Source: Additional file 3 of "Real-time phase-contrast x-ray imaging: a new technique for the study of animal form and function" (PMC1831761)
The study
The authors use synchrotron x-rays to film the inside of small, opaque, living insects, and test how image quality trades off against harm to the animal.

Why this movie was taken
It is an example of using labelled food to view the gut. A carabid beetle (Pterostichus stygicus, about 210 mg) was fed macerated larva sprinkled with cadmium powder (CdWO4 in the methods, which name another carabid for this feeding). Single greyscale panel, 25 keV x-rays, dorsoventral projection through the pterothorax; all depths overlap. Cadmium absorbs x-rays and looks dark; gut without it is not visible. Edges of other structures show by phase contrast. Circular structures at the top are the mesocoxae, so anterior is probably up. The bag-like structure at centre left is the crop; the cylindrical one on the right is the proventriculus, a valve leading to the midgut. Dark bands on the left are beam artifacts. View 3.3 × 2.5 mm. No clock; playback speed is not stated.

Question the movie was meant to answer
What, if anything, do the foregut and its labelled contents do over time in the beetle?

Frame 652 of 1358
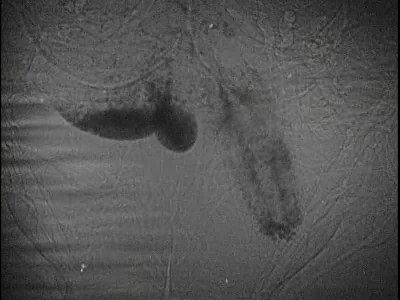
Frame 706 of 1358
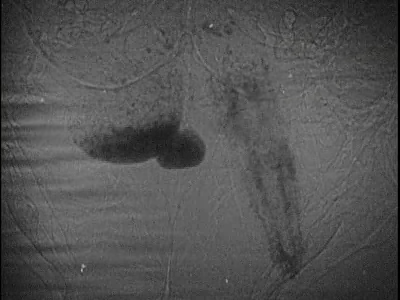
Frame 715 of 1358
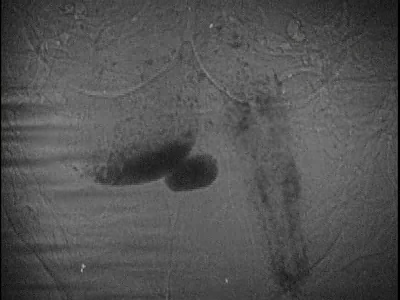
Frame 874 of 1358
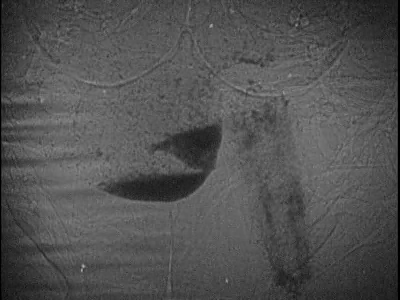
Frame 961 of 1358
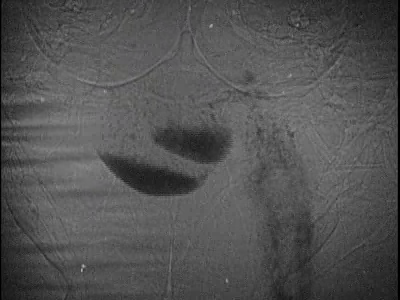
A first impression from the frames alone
Rhythmic tip-to-front waves in the valve could pump unlabelled midgut fluid forward into the crop. Seen: the proventriculus repeatedly extends its tip, a narrowed zone travels toward the front, the front swells with grains, and the organ then shortens and widens. Tracer never appears beyond the tip when the tip is in view. Between strokes the crop contents also loosen from dense masses into grains in paler fluid (526-582, 1047-1240). Known: carabids generally move midgut enzymes forward and begin digestion in the crop. Inference: the wave could be a reflux pump for invisible enzyme fluid rather than a failed delivery movement. This would join the reversed wave, the missing delivery and the dilution in one explanation. The crop fluid could instead be swallowed, or already present and simply remixed.

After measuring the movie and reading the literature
Beetle gut valve's waves run headward, pumping untested
In one live ground beetle, four clear waves of slight narrowing ran along the gut valve from its rear tip toward the head while the labelled grains stepped toward the tail, and whether these waves pump clear midgut fluid into the crop could not be tested because that fluid cannot be seen.

What the pump idea needs first cannot be tested here: clear midgut fluid is invisible, and the front of the crop is outside the picture. The movie can say how the valve moves.

The proventriculus lies between crop and midgut, and ordinary delivery would send a wave from crop to midgut. In 4 of 5 candidate events, all in one beetle, the wave runs the other way, from the rear tip to the front, at 1.7-2.3 pixels per frame. The fifth is hidden by crop tracer. Motion timing is ordered in all four (Spearman -0.99 to -0.69). Paling gives the same order less firmly (-0.29 to -0.81). Overall directional energy only just separates from a shuffled null (p 0.08 and 0.04), and windows between waves show the opposite order. I trust the waves because motion, paling, lagged correlation and the frames agree.

Narrowing is real but slight, 6-13%. The tissue lengthens 11-29% in all four and recovers in three; the last was still long when the movie ended. No closure of the lumen is shown.

Grains do not advance as the band passes. In 4 of 4 waves at least 96% of positions move tailward at 0.38-0.54 pixels per frame, against nearly zero between waves. Net displacement over a cycle is tailward at every tracked position in three; in the fourth the frontmost point stays or goes 3 pixels headward. A clump at the front bend also drifts 6-8 pixels headward before jumping tailward. Whether grains sit on the wall or in the lumen cannot be seen.

The crop gives the pump no support. Its rear edge advances alike in and out of waves, and the second loosening precedes its wave. With two waves per test this is a weak negative, so a fluid pump is not excluded.

My reading is kneading and repositioning of a closed valve after the crop squeeze, perhaps helped by crop refilling. That role is inferred. The authors already name mixing movements and peristalsis and call the valve closed; Figure 1, the only figure of this experiment, has three stills and no time course. What remains new is direction, speed and tailward steps, for four waves in one restrained, irradiated animal. Contraction waves on an insect crop and regurgitated beetle midgut secretion are in print. Older carabid papers were not read. The other two movies show no proventriculus. Soluble contrast placed in the midgut would decide.

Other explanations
1. Reflux pump for midgut fluid (the first reader). Its decisive test, soluble contrast in the midgut, cannot be run here. For: a headward constriction could move fluid headward; valve shut to grains; crop loosens. Against: no headward grain step as the band passes in 4 of 4; narrowing only 6-13% with no sign of lumen closure; crop edge advances alike in and out of waves (1.10 v 1.01, 0.62 v 0.65 px per 3 frames; p 0.95, 0.90); second loosening precedes its wave. The null is weak: two waves per test, front of crop unseen. Probability 0.12.
2. Passive return by the refilling crop. For: both drift tailward after squeezes. Against: does not explain repeated rear-first lengthening. Sole cause 0.07; contributor 0.5.
3. Failed delivery strokes against a closed valve. For: authors call it closed; tip grains persist; grains step tailward. Against: wave order is the wrong way for ordinary delivery. Probability 0.18.
4. Beam or restraint effect on a real movement. For: thorax irradiated, beetle fixed to a coverslip. Against: authors report no negative behaviour for about 5 min, though gut effects were untested. Probability 0.15.
5. Artefact. Landmarks were still through waves 1, 2 and 4; wave 3 includes a body shift of about 3 px sideways and 1 px along the body and a brief jump at 1129-1132, too small for its 13-23 px steps. Frames 706-800, with large body motion, were not used. Probability 0.04.
Explanations 2-5 can overlap.

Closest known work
Nearest: PMC1831761 (opened), the source, names 'mixing movements and peristalsis' of a closed valve in this movie. Left as new: the waves' headward direction, their speed, and tailward grain steps, for 4 waves in one animal. PMC3969292 (opened): honeybee crop and proventriculus contractions, including complete waves along the crop wall, scored by eye in dissected bees; no grain tracking in passages read. PMC11209139 (opened): predatory beetles regurgitate midgut secretions to liquefy prey; no valve movement. PMC3429060 (opened): locust foregut rhythms under stomatogastric ganglia; no proventricular wave in passages read. PMC2933646 (opened): fly larval midgut junction peristalsis, a different region. Older carabid proventriculus papers (recalled, e.g. Cheeseman and Pritchard 1984) did not appear in my searches and were not read; they might already describe this.

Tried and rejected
Fixed-threshold width map: broke up where tracer is thin; replaced by two relative width measures. Lag search over +/-120 frames picked lags beyond one wave; repeated within +/-54. Directional energy: kept, but weak against the shuffled null. Fixed-window tracer mass in the front: fell 885 to 595 in wave 2; rose 635 to 696, then 559 in wave 3; rose 303 to 425, then 321 over 1188-1300; confounded by translation, so neither supports nor refutes transport. Crop area: front out of view. Tip position saturates at 264 px, so its retreat is quoted for no wave; shortening rests on tracked segments and frames. Front-clump tracker may switch clumps; the headward drift of 6-8 px before its tailward jumps is a reading against purely tailward motion. Fifth wave not counted. Only every third frame was decoded.

